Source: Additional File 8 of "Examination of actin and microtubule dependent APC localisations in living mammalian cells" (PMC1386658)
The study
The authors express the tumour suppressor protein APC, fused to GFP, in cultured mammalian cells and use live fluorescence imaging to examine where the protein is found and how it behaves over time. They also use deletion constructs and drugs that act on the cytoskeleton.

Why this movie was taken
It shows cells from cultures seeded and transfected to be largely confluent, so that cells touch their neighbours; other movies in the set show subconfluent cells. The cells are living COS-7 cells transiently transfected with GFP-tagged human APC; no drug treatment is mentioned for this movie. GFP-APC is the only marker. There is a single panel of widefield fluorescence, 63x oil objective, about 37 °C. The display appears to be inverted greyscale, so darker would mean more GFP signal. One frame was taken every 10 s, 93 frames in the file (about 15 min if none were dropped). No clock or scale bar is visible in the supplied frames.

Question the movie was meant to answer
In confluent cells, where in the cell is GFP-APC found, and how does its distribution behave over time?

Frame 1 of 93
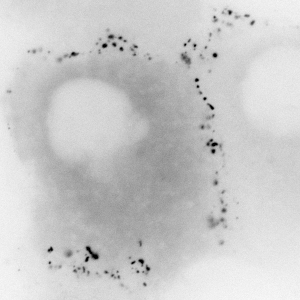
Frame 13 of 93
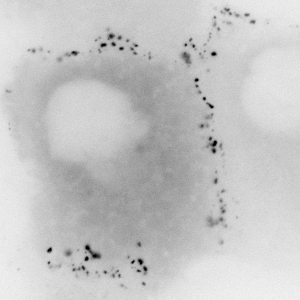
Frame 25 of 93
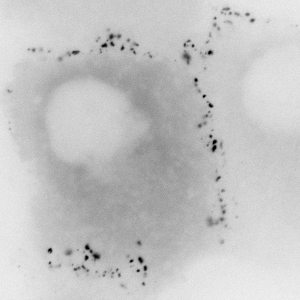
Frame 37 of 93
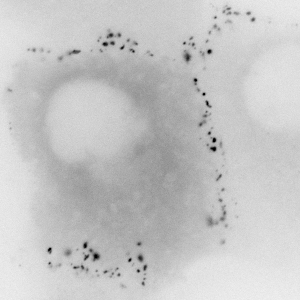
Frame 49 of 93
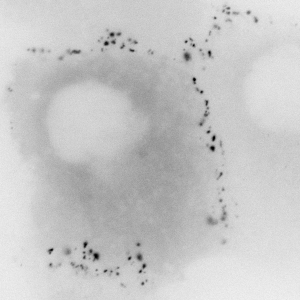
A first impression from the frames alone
APC puncta act as strain markers: the upper border compacts, mid-border moves most and the far end stays nearly fixed. The notes describe a shared slide toward the multicellular corner, but the displacement looks graded. By eye, the gap from the first to the fourth punctum of the file shrinks by roughly a quarter by about frame 50. The gap from the fourth to the fifth (wedge-shaped) punctum does not shrink and may widen. The compact group and the punctum beyond it move most, about 1-2.5 µm if the nucleus is 20 µm across. The lowest faint puncta of the border hardly move, so the gap behind the fastest punctum opens. A border sliding as a rigid strip would keep its spacings. Local shortening near the corner with passive stretching farther away would give this pattern, so APC clusters may be reporting junctional or cortical strain. The force source is inferred, because neither membrane nor myosin is labelled.

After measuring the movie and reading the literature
APC spots at a cell border shift unevenly
Along one border of one cell, spots of the protein APC slide by very different amounts in about ten minutes while the border keeps its overall length, so some gaps close and others open; whether this shows force stretching the border was not testable here, and the pattern fits simple stretching poorly.

APC marks discrete spots where a confluent COS-7 cell meets its neighbours. The question is whether the spots on one border act as beads on a stretched string. The deciding tests, a label for membrane, cadherin or myosin in the same cell and a myosin inhibitor, cannot be run on this movie, and the strain test that could be run came out weak.

What is seen, on 1 border of 1 cell, is that the spots do not move as a rigid strip. From frame 3 to 49 the first-to-fourth spacing falls 28%, the fourth-to-wedge spacing is unchanged (+3%), and the gap behind the fastest punctum opens 29%. Localisation scatter is about 0.1 px. The first reader measured well by eye.

The string model fits poorly. Border length is constant (+0.5% end to end). The wedge-to-compact-group gap closes 10%, the compact group opens 47%, and the next gap closes 13%. One lower punctum goes backwards, and two puncta 11 px apart move five-fold differently. Position along the border explains a fifth to a third of the variance (p 0.02-0.05). A uniform-strain fit predicts left-out puncta with 2.70 px error, against 2.78 px for a rigid fit. Spacing changes above 20% also occur on the other borders of this field: 16 of 60 pairs here, 11 of 65 top, 8 of 80 bottom, 14 of 58 at the corner. Other puncta also shift up by 2.2 px, so a 'fixed' far end depends on the reference.

Two other movies were measured, one border each. In S9 one pair opens from 16.6 to 21.3 px while the full span stays within 1 px of 187 px. In S10, after nocodazole, two bright clusters close from 17.5 to 10.3 px, the next gap closes from 24.8 to 11.4 px and the one after opens from 7.8 to 18.4 px. Intact microtubules are therefore not obviously required, though nocodazole can itself raise contractility (established knowledge). The specific graded pattern was not shown elsewhere.

The authors tracked junctional puncta, tied their slow motion to edge remodelling, called them immobile relative to the cortex, and found them unaffected by nocodazole but contracting along an edge after cytochalasin D. Carriage by the cortex is their idea. What I did not find there is uneven spacing at constant length. Non-uniform junctions and local condensing are known for cadherin systems.

My reading: uneven carriage by a remodelling border plus independent splitting and merging (inference, about 0.6); smooth strain as sole cause 0.1. Microns are uncertain two-fold.

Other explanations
1. Smooth passive strain of one continuous border (first reader). For: weak significant gradient; upper gap -28%, F182-L191 +29%. Against: constant length; compact group opens 47%; wedge-Ctop closes 10%; L210 moves oppositely; neighbours 11 px apart differ five-fold; an affine fit barely improves prediction. Sole cause 0.1; not excluded as a component.

2. Independent movement, splitting and fusion of clusters alone. For: F182 elongates obliquely, leaves a tail and closes on the faint punctum ahead (10.2 to 4.2 px by frame 49); the compact group re-sorts; similar local relative motion on all borders. Against: weak gradient and shared upward drift. 0.22.

3. Whole-field drift or stage motion: may explain part of the common upward shift, not gap changes. <0.03.

4. Focus change or tilt: puncta blur late, but most change precedes frame 60 while A4-wedge and L201-L242 stay constant. <0.05.

5. Misidentified puncta: possible for the second, third and some faint ones; unlikely for the first, fourth, wedge, Ctop and L191 (linked in 92-93 of 93 frames) and F182 (seeded tracker).

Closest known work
Nearest: PMC1386658 (source, passages opened). Same movie and passive movement with the edge; no spacing analysis. Left as new: only the measured uneven spacing at constant length.

PMC8205493 (passages opened): single junctions in Xenopus are mechanically heterogeneous along their length, set by cadherin clustering. Same: non-uniform behaviour within a junction. Differs: cadherin, tissue, mechanics tested.

PMC3817131 (passages opened): junction material spreads or condenses locally along Drosophila contacts; cites actin-dependent flow of cadherin-catenin puncta. Same: local spreading and condensing. Differs: protein, elongating contacts.

PMC10148130 (passages opened): APC-dependent actin supports junction length and vertex motion in SW480 cells. Same: APC and junction dynamics. Differs: whole-junction measures, no APC puncta as markers.

PMC6037471 (abstract passage opened): vertices of contracting interfaces slide independently. Differs: vertices in fly embryos.

PMC522808 (search abstract only): Drosophila E-APC shuttling between junction and cytoplasm; no strain measure seen.

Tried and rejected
- Phase-correlation drift test failed on a library argument; replaced by correlation fitting.
- The wide-window seeded tracker jumped between close puncta (second, third, C140, L210/L219); those values were replaced by linked tracks.
- In S10 the seeds B and C collapsed onto one cluster and F/G, H/I later merged; remeasured with a peak follower. In S9 seed b wandered off its punctum; c-d is used instead.
- Neighbour interpolation was not significant at frames 37 and 50 (p 0.18, 0.17), only later (p 0.012-0.043).
- The top and bottom borders lack an ordered gradient (quadratic p 0.24-0.68), which first suggested that the right border is special; a check weakens this, since local relative motion is similar on all borders. The affine leave-one-out error is compared with in-sample rigid and shift errors, which is slightly unfair to the affine model.

